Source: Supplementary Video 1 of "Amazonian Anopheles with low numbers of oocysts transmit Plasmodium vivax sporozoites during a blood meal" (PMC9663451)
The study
The authors fed field-derived Anopheles of five species, and colony An. aquasalis as the reference, on blood from P. vivax patients through a membrane. They counted oocysts in the midgut at day 7 and sporozoites in the salivary glands at day 14, and tested for parasite DNA in blood the mosquitoes had salivated into.

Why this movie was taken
It accompanies the authors' check on the condition of salivary-gland sporozoites 14 days after infection. It shows P. vivax sporozoites from colonized An. aquasalis, in a single light-microscope view at 40× magnification, with no fluorescent marker. For counting, glands were dissected in RPMI-1640, pooled and macerated; that this is the same preparation is likely but not stated. A graduated scale is visible at upper left, but its calibration is not given. The framing and apparent magnification differ between the first and last frames. Frame interval and duration are not stated; no clock is printed. Other objects in the field are not identified.

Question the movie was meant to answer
Do the sporozoites show any movement of their own at this stage, and if so, of what kind?

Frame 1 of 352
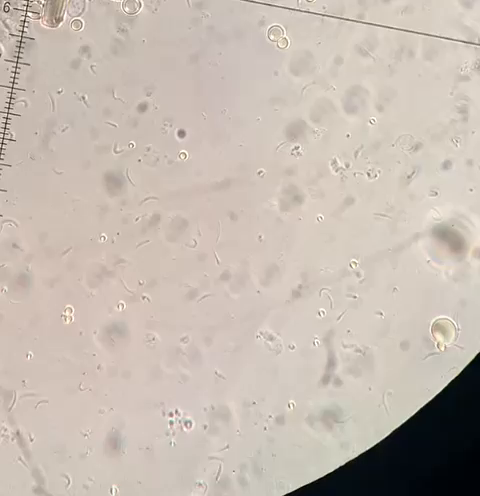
The slender, curved cells scattered through this fluid are most likely *P. vivax* sporozoites, the stage that a mosquito injects with its saliva. They form in midgut oocysts, then invade the salivary glands and wait there. In well-studied rodent malaria species, subpellicular microtubules running back from the apical end hold the cell in a crescent. Beneath the plasma membrane, a myosin motor pulls actin filaments rearward, and adhesins such as TRAP link that force to the substrate. The cell then glides forward without cilia or flagella, often in circles set by its curvature. Sporozoites need this motility to move through skin and reach the liver.

The movie asks whether these day-14 parasites can move on their own, by gliding or by bending and waving in place, rather than just drifting with the fluid.

Dozens lie mostly singly and in all orientations, with no intact gland lobe in view, which fits release from macerated tissue. Many keep a smooth arc, while others look nearly straight or sharply hooked; that could reflect flexing, tilt or damage. Several touch a large round refractile body, perhaps a lipid droplet, by chance or by adhesion. Well-kept outlines suggest intact cells, but a single unlabelled frame cannot show viability or motility.

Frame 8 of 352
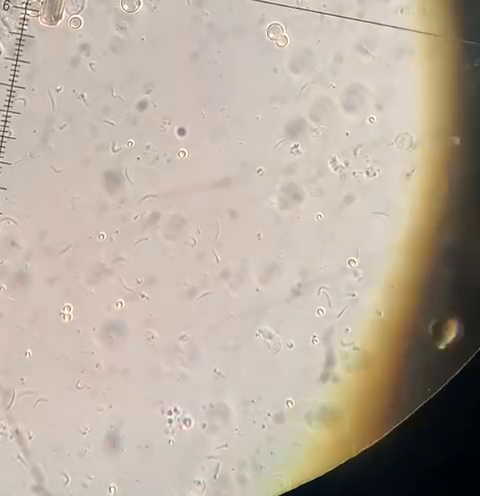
The sporozoites stay essentially in place over this short interval, with no clear gliding. Nearly all keep their positions relative to neighbouring cells and round bodies, and the slight displacement they share also moves the eyepiece scale, so it comes from the camera rather than from the parasites or the fluid. No drift shows over so few frames, but a slow current would need a longer interval to appear, and round bodies resting on the glass would not reveal it.

A few cells may be flexing: one beside the granular clump looks more arched than before, and a thin process now projects from a small round body. Bending driven by the parasite's actin-myosin motor could do this, but so could passive rolling or tilting through focus.

Missing travel does not mean immotile cells. Rodent-malaria sporozoites glide at about 1–2 µm per second, so if these frames are only fractions of a second apart, even a glider would barely advance. Parasites around the large refractile body are lost to uneven illumination, not departure.

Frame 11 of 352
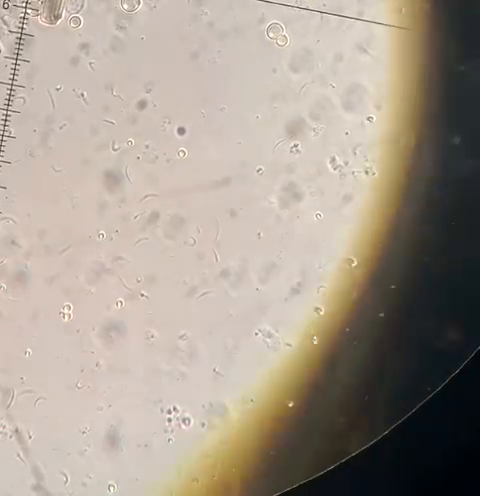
The sporozoites still show no clear gliding: across the evenly lit fluid, the crescents keep their positions, orientations and spacing relative to neighbouring cells and round bodies. With only three more frames and no known time step, this says more about the shortness of the interval than about whether their motor works.

The best candidate for movement remains the sporozoite beside the granular clump, whose outline now reads as a longer, fuller arc while the clump stays put. Slow flexing of a cell anchored at one point could produce that, but so could a slight roll or tilt that brings more of its length into focus. Most neighbours keep their curvature, as expected if the microtubule-supported cortex holds their shape at rest.

Parasites near the field edge, including a strongly hooked one, are hidden by advancing shadow from the optics, so their loss is neither migration nor lysis. The process noted earlier on a small round body is hidden too, leaving its flexing untested.

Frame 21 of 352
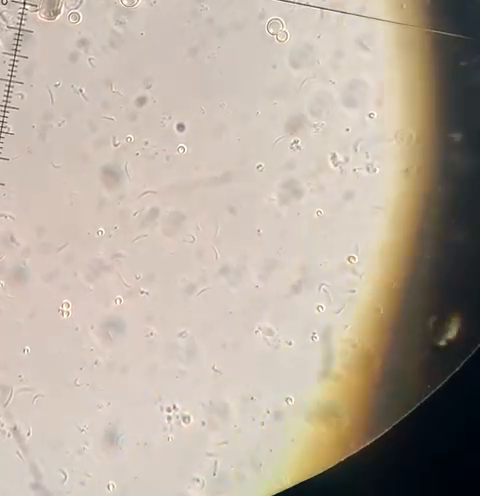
The sporozoites still hold their places, with no gliding evident over these ten frames. Across the evenly lit fluid, the crescents keep their spacing and orientation relative to round bodies and clumps, and the small shift they share also moves the scale. Whether they have settled on the glass or hang just above it cannot be told over so short a step. Contact alone would not start gliding: in other *Plasmodium* species, that also requires adhesin secretion and cycles of attachment and release.

The case for flexing beside the granular clump is now weaker: that sporozoite keeps a shallow arc in the same place and bends no further, so the fuller outline noted earlier may have been a focus or lighting effect.

As the optical shadow retreats, a strongly hooked sporozoite reappears beside its small round neighbour, confirming that it was hidden. Its longer visible limb emerges with the returning light, so it is not evidence of unbending. Its hook could be a natural bend, tilt or damage.

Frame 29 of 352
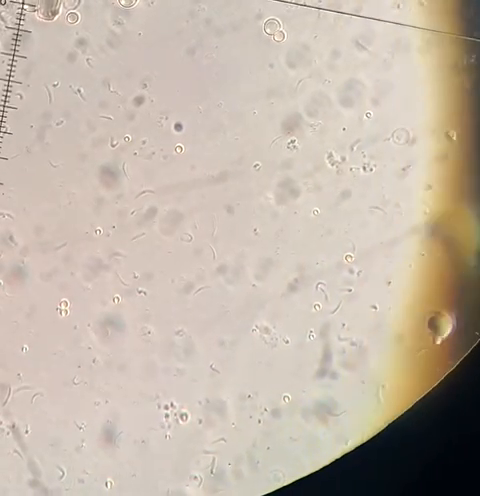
The sporozoites remain in place, with no gliding: the crescents keep their spacing and orientation relative to neighbouring round bodies and clumps, after allowing for a small shift they share with the scale. The hooked cell is the best test, because it stays well lit throughout, and its bend and longer limb hold steady. That fits a fixed shape held by the cortex, or a cell damaged or at rest, better than active flexing.

Two cells are new, weak candidates for bending in place. A small curved one near mid-field now looks closer to a closed loop, and a short one low in the field looks more kinked. Rolling or a focus change could do the same, so reversal or repetition would be needed to show motor-driven flexing.

More crescents emerge as the shadow retreats; they were hidden, not arriving. A round body with a thin process, probably the one noted earlier, is visible again, so the process may be a lasting attachment, perhaps a sporozoite touching it.

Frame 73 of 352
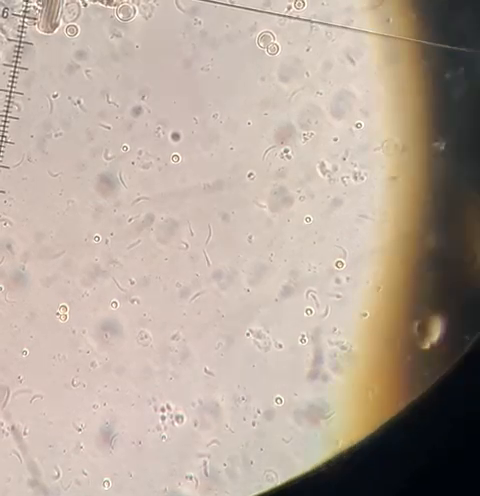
The sporozoites still do not glide, but some now turn, change outline and shift slightly, as suspended crescents would when they roll and drift. The small mid-field sporozoite that had nearly closed into a loop is now an open hook, and the short kinked one low in the field looks straighter. An arc beside the end-to-end pair flattens, the cell below that pair turns by about 10°, and another, near the scale, has its upper end closer to a small round body.

Cells and debris also no longer keep their places exactly. A U-shaped sporozoite and a small twisted body elsewhere both shift by about a quarter of a sporozoite length in the same general direction, while round bodies and specks stay fixed, so a slow current probably carries whatever is not stuck to the glass.

A live cell adhering at one point and flexing could change outline too, but a rigid crescent rolling or tilting needs no motor, and the focus has also changed. The fuller arc beside the granular clump is therefore no better evidence.

The strongly hooked cell stays bent. The thin process on its round body persists, supporting lasting contact rather than active waving.

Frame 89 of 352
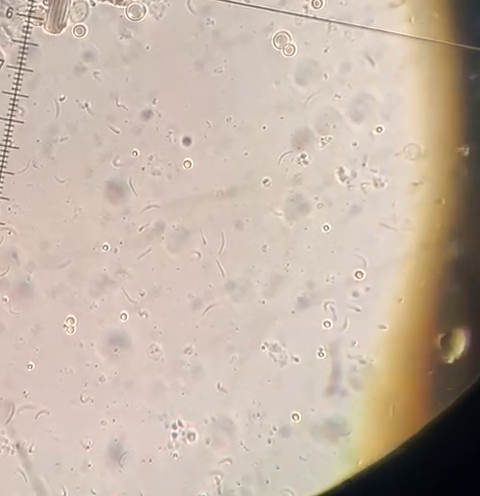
The sporozoites still do not glide, and the few that change outline fit rigid curved cells rolling as well as cells bending. The small mid-field sporozoite that had opened into a hook is curled more tightly again, and the short low one that had straightened is kinked once more. Beside the strongly hooked cell, a short sporozoite turns from nearly level to oblique, and one in the upper left steepens by about 10°, after allowing for the slight enlargement of the whole view.

A reversal does not by itself show a motor. Thermal motion turns a small body back and forth, and a bent body rolling about its length looks alternately kinked and straight. An actin-myosin motor flexing a cell held at one end could also do this, but nothing here shows a held end. Focus shifts remain a further rival, because several arcs fade or sharpen together, though most crescents keep their curvature.

The strong hook persists. The process on its round body is now too faint to test, so its lasting contact is less certain than I suggested.

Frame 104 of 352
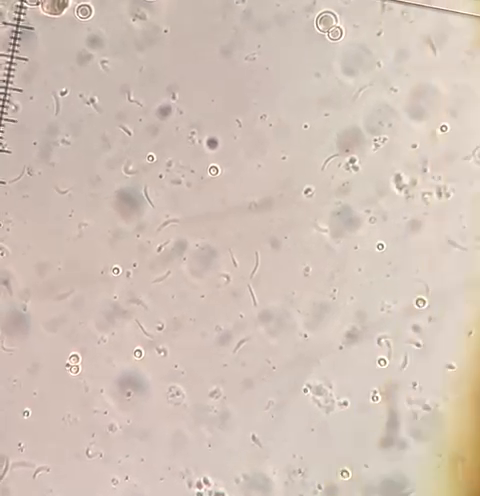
The sporozoites do not glide; a few turn or roll. The view enlarges by about a fifth, but the crescents spread apart in proportion with the round bodies and clumps, and the pair lying end to end at mid-field keeps its angle and gap. A cell gliding even a body length would have broken that pattern.

The sporozoite in the upper left steepens by a further 10° or so, and the one near the top edge turns by a similar amount. An arc near the end-to-end pair, which had looked straight, starts to bow opposite to its earlier curve. Its tip-to-tip length barely alters, as expected if a stiff crescent rolls over; straightening and re-bending would change it more once the bow deepens.

The short low sporozoite looks less kinked, but the small mid-field one stays hooked without another clear cycle. The reversal reported earlier is therefore tentative evidence of bending: a short cell rolling could mimic it. Resting or damaged cells would look the same.

The strong hook persists through passing shadow. An arc beside a nearby round body, probably the earlier "process", is visible again, favouring a sporozoite in lasting contact.

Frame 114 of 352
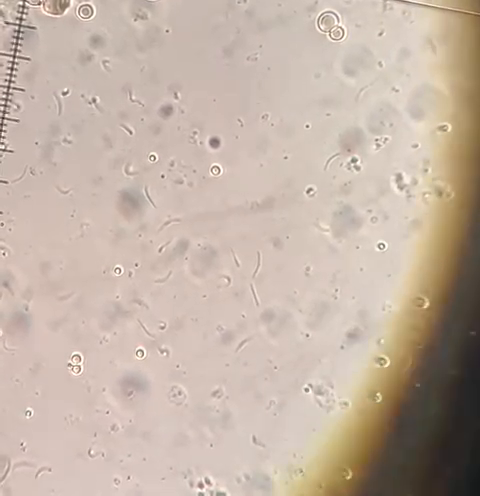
The sporozoites still do not glide, and the alternating kink of one short cell is weaker evidence of bending than it looks. That cell, low in the field and straighter ten frames ago, is kinked again. It has now alternated more than once, but a bent body rolling about its length would do the same, and it has crept slightly in the direction taken by loose debris, so it does not seem to be fixed at one point.

An arc near the end-to-end pair gives a clearer hint of rolling. It now bows more deeply on the side opposite to its earliest curve while its tip-to-tip length stays the same. A cell flexing its body would draw its tips together; a stiff crescent turning about its long axis would not.

The small mid-field hook looks slightly rounder and a short cell to its left more bowed, but both changes are too slight to count as flexing. The end-to-end pair keeps its gap, and neither member has glided.

The strongly hooked sporozoite keeps its bend until optical shadow covers it and its neighbours; their disappearance is neither departure nor lysis.

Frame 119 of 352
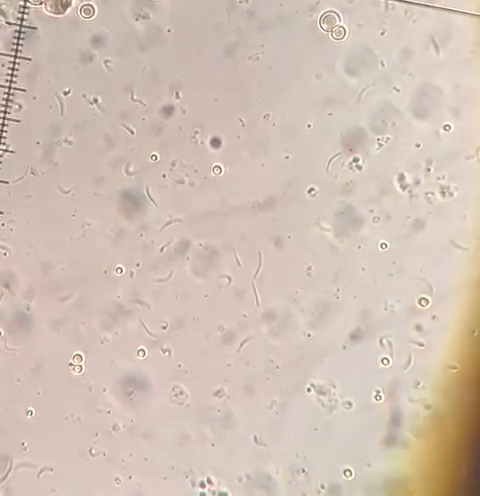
The sporozoites again show no gliding, and this short interval adds no convincing bending. The crescents hold their spacing and orientation once the slight shift shared with the scale is removed. The short cell low in the field stays kinked without completing another cycle, so the case for repeated flexing is neither strengthened nor refuted. The end-to-end pair looks marginally closer, but the change is too small to count as travel.

As the optical shadow retreats, the strongly hooked sporozoite reappears with the same sharp bend and long limb, and its curved neighbours are uncovered where they lay. A fixed deformation, or a cell held at rest by its cortex, still explains this hook better than active flexing. The arc beside the nearby round body also returns in place. Its outline looks like a separate sporozoite, so persistent closeness is clearer than true adhesion.

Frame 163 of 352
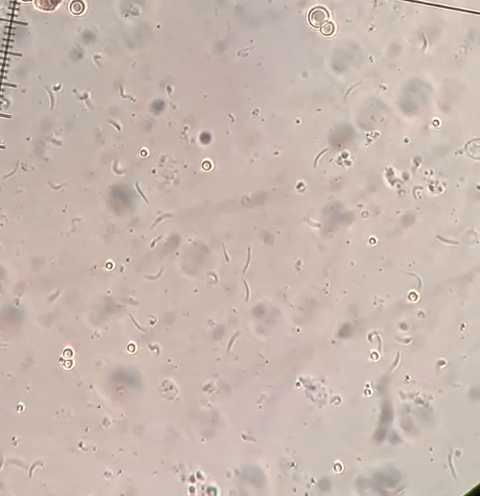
Many sporozoites now turn and drift slowly, as curved cells loose in the fluid would, and none glides. The short cell beside the strong hook swings from oblique back to level and then bows into a shallow crescent. The cell below the end-to-end pair turns about 10° toward upright, the one near the top edge turns about 20° and bows, and the pair's lower member becomes more arched. Low in the field, the short kinked cell is straighter again.

These changes differ between neighbours, so a shared focus change explains them poorly. They come with a common creep, however: turning cells and several bits of loose debris shift the same way by about a tenth of a sporozoite length, while round bodies and a few crescents stay put. That favours suspended bodies, carried by a slight current and turned by thermal motion, over cells anchored to the glass. Actin-myosin flexing remains possible, but nothing here requires it.

Crescents uncovered by the retreating shadow are not arrivals.

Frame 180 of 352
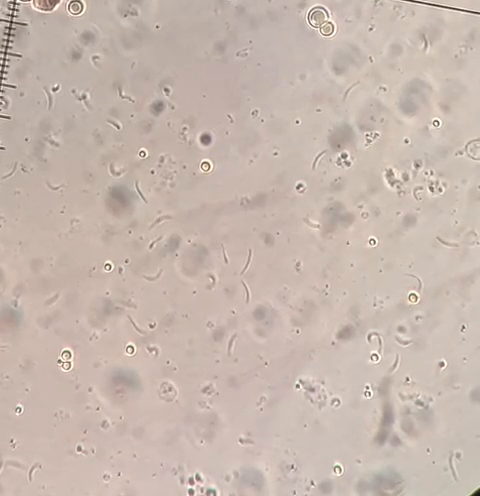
Several sporozoites turn without advancing, and the clearest new case is the end-to-end pair. Its upper member leans about 7° further from vertical and its lower member tilts about as far the opposite way, sharpening the angle between them while their facing ends stay close together. The slight shift and focus change shared by the field would not turn two neighbours in opposite directions. The cell below the pair becomes about 10° more upright, and the short sporozoite beside the strong hook bows more deeply.

Independent turning of neighbours is what thermal motion does to small suspended rods, and a crescent rolling about its length deepens or loses its bow without flexing. Waving cells of rodent *Plasmodium* instead hold one end to the substrate and swing the rest (PMC8557484); a fixed end is not evident in the cell below the pair. Touching tips might let one member of the pair push the other.

The strong hook and most crescents keep their shapes. The small mid-field hook looks more open but also softer in focus, so it adds little. None of the cells that can be followed glides.

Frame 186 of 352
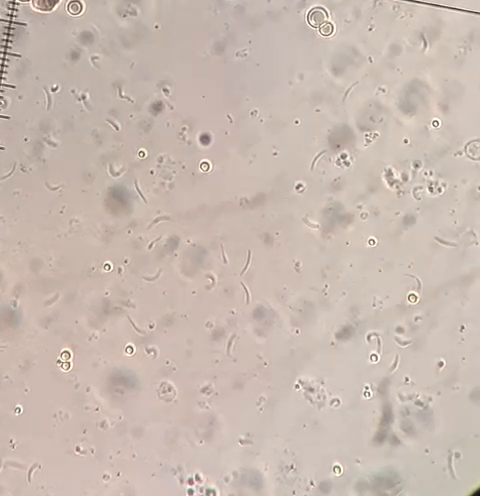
The sporozoites are almost unchanged over these six frames, with no gliding and no new bending or pivoting that stands out from frame-to-frame flicker. Once the slight shift shared with the scale is removed, the end-to-end pair keeps the sharper angle it had just reached, with its facing ends still close together. The short sporozoite beside the strong hook also stays bowed, and its middle looks only marginally more angular.

Neither cell springs back, so each holds its new posture at least briefly. A motor-driven cell pausing while attached at one point could do this, but so could a cell that had passively rolled and settled. The hold therefore does not separate the two explanations, and a return swing would be more informative.

The strong hook, the slender cell below it and the arc beside the round body also keep their shapes. Any activity is probably intermittent, though so short an interval of unknown duration cannot show that these cells are inactive.

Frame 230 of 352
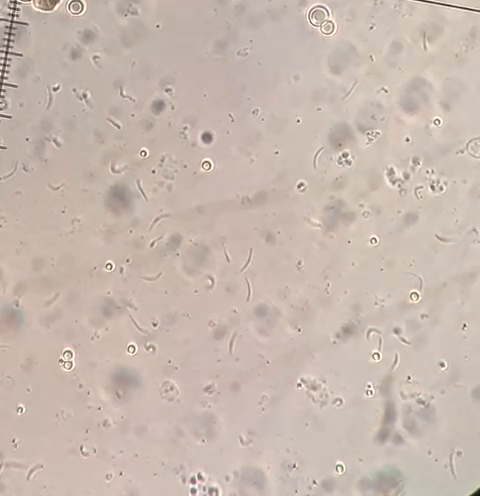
The short sporozoite beside the strong hook makes the return swing I was looking for, but the swing does not separate a motor from passive turning. It stays bowed and nearly level at first, then turns oblique and progressively straightens next to the same small dark body. Its shorter final outline suggests that it also tilts out of plane. The small dark body creeps along too, so it is not a fixed pivot.

In the end-to-end pair, the lower member swings about 14° back toward upright while the upper leans a little further, so they need not move together. Near the top of the field, an arc above the granular clump passes from bowed one way through straight to slightly bowed the other way, its tip-to-tip length unchanged. That is how a stiff crescent looks when it rolls over.

The hook also changes: its short upper arc opens from a tight curl toward a level bow, while the long limb keeps its place, so the two parts may be separate cells.

Reversals that differ between neighbours exclude a shared focus change, but thermal rotation of loosely suspended cells would produce them. Motor-driven flexing remains possible. No sporozoite that can be followed glides.

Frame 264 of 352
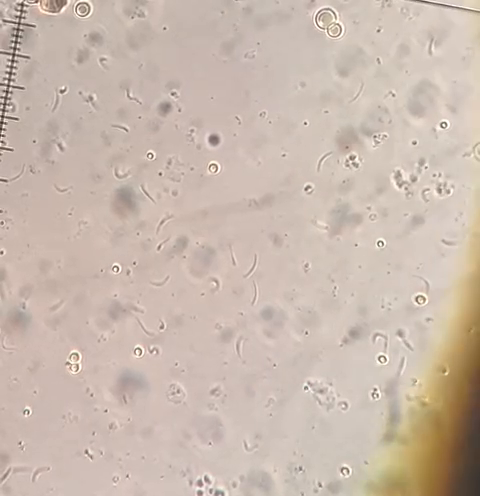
Several sporozoites keep turning and rolling, each in its own way, which fits cells loose in the fluid rather than held to the glass. In the end-to-end pair, the lower member swings past upright to lean the other way while the upper barely turns. The cell below continues its slow turn to upright and bows a little more, and one in the upper left tips almost 20° toward level as it arcs. The short cell beside the strong hook turns steadily steeper.

The arc above the granular clump now bows clearly to the opposite side with its tip-to-tip length unchanged, so it has probably rolled over rather than bent. Round bodies, clumps and scale make only a small shared shift, so these different turns are not camera rotation. Drifting cells creep on in one direction and loose debris goes with them, as a weak current would carry both. Thermal rotation could supply the turns; actin-myosin force is not excluded.

The arc by the round body stays the same, probably because it is stuck there. The hook's short arc opens further while its long limb stays, and the slender cell below straightens slightly. None of the traceable cells glides, and those lost at the edge are covered by returning optical shadow.

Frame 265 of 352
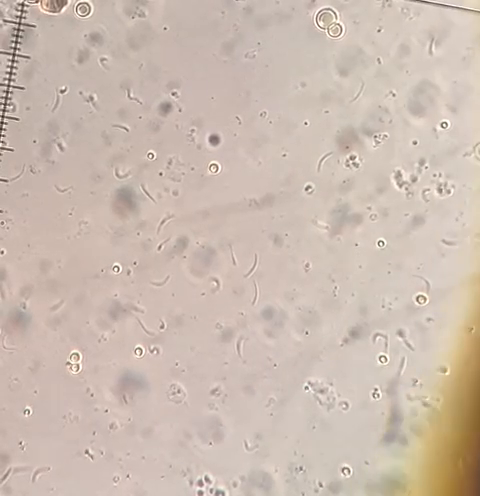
The sporozoites do not visibly change over this single frame step: none glides, bends or pivots. The lower member of the end-to-end pair keeps its new lean, the cell below stays bowed, and the short sporozoite beside the strong hook holds its steep angle against the small dark body. The tiny shift they make is shared with the scale and round bodies.

This stillness fits the earlier turns having built up over many frames rather than as sudden flicks. Slow flexing by a partly attached cell's actin-myosin motor would look unchanged over so short a step, but so would a resting cell or one rolling slowly, so the cause remains open. The optical shadow draws back slightly, and the material it uncovers beyond the hooked cell was already there rather than newly arrived.

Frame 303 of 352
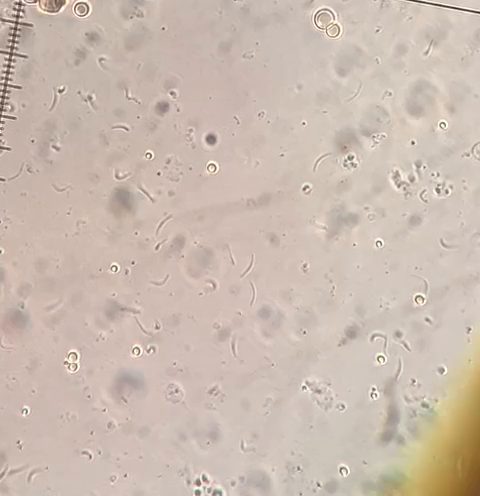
Several sporozoites keep changing direction or outline without advancing under their own power, again as if each rolls and turns separately. The cell below the end-to-end pair, turning the same way since early in the movie, passes through upright and loses some of its crescent. Near the top edge an almost upright cell tips about 25° to oblique, its middle moving less than either end. One toward the side edge turns from nearly level to hooked and looks shorter, which suggests tilting out of plane. The sporozoite beside the granular clump looks a little fuller while the clump holds still.

Opposite changes in different cells argue against a shared focus change. Turning about the middle, with both ends moving, fits a free body better than one held at an end, where waving would pivot. Many of these cells also continue their common creep, by roughly a tenth of a body length. Actin-myosin flexing is not excluded, but thermal rotation in a weak current would suffice.

The pair largely keeps its geometry, and the arc by the round body stays stable. The slender cell below the hook only wavers in curvature. No traceable sporozoite glides; the optical shadow withdraws, then covers the corner again.

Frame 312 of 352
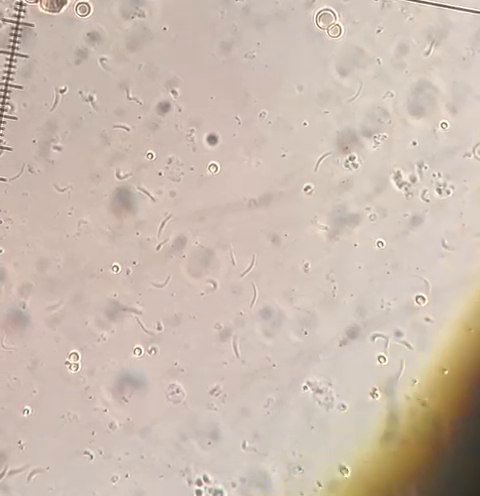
Most sporozoites hold their shape and place over these nine frames, but the short one beside the strong hook swings again. From its steep slant it turns about 10° toward level, its far end lifting while its near end stays close to the small dark body. The hook's long limb keeps its place, so neither the small shift shared with the scale nor a general focus change explains the turn.

This reverses its earlier steepening, but a reversal is what random thermal turning gives as readily as a motor. Nor is the dark body a fixed hinge, because it has itself crept along during the movie. Passing shadow also makes the angle less certain.

The end-to-end pair, the cell below it and the arc beside the granular clump change by only a few degrees. The hooked cell toward the side edge looks shorter and fainter, too ambiguous to call bending. No traceable sporozoite glides, and the cells dimmed near the corner are shadowed rather than departing.

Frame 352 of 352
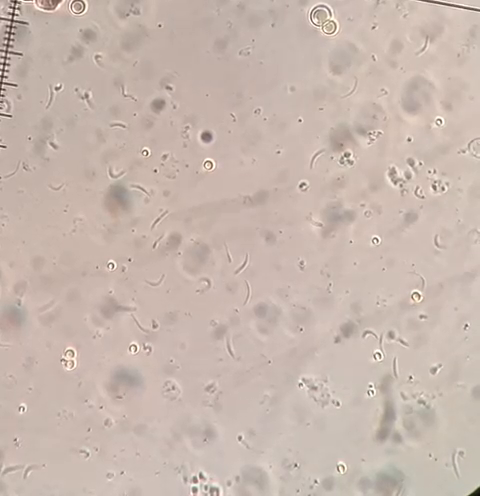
Sporozoites continue to turn and roll to the last frame, and none that can be followed glides. The slender cell below the strong hook swings about 20° through upright to lean slightly the other way, moving at both ends. The cell below the end-to-end pair leans further past upright, completing a turn of about 80° since the start. A U-shaped cell toward the scale curls more deeply, and the one near the blurred dark body below it tips toward level while bowing opposite to its early curve.

The strong hook now looks like two touching sporozoites: the long limb projects past its junction with the short arc, which has reoriented independently. My account of one cell with a fixed, possibly damaged bend was probably wrong. The crescent uncovered near the corner is no arrival.

Over the whole movie, the cells that turn most mostly drift as well, in one shared direction and by less than a body length, along with loose debris. Those that stay put, including the arc by the round body, hardly turn. That pattern fits suspended crescents moved by thermal motion and a weak current, not anchored cells driven by actin-myosin. Some activity could be hidden within it, but the movie does not show that these parasites are alive or able to glide.

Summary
*P. vivax* sporozoites wait in the mosquito salivary glands until they are injected into skin. In related species, an actin-myosin motor beneath the membrane is coupled through surface adhesins to the substrate, and microtubules keep the cell crescent-shaped. Coordinated attachment and release gives gliding; attachment at one end gives waving (PMC8557484).

Here, dozens of sporozoites lie mostly singly. Up to frame 29 they look nearly still. From then on many turn slowly and separately: the cell below the end-to-end pair rotates about 80° by frame 352, the one near the top edge by a similar amount, and the short cell beside the "strong hook" tips, bows and swings back. Several arcs flatten and then bow the opposite way. Many cells also drift in one common direction, by less than a body length, and loose debris drifts with them; round bodies and a few crescents stay fixed. The hook looks like two touching cells. No traceable sporozoite glides.

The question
No self-driven movement can be shown. The cells do turn and change outline, and neighbours differ, so this is not the camera. But thermal motion and a weak current explain it. Over 16 frames most freely turning cells rotate 4–9°, close to what a free rod of that length should do given how far its centre jiggles. Turning cells that were checked have no fixed end, unlike waving. Twisted debris turns too, and the most firmly fixed crescents hardly turn.

Some active flexing could still be hidden. In mouse malaria, only about 4% of salivary sporozoites moved without albumin (PMC4943629), so stillness here need not mean damage. Without timing or killed controls, the movie cannot give speeds, the fraction alive or the capacity to glide.

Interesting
1. Curvature reverses without bending. An arc near the end-to-end pair goes from straight at frame 73 to deeply bowed by 119, and one above the granular clump reverses between 180 and 264. Their tip-to-tip lengths change by only a few percent; the deeper bow would have drawn the tips together by over a tenth. I am fairly confident that these are stiff crescents rolling over. Three-dimensional imaging with a membrane dye would confirm it.

2. A minority of crescents, such as the arc by the round body, neither drift nor turn appreciably. They are probably stuck to glass or debris; adhesion by the parasite's own adhesins is possible. I am moderately confident of the split. A viability dye, heat-killed controls, albumin and warming would show whether either group can move.

3. The end-to-end pair changes its angle while its facing ends stay close, and the former "hook" may be another pair. Adhesive contact or chance proximity could explain this. My confidence in adhesion is low. Gentle flow, with adhesin staining at the contact, would test it.

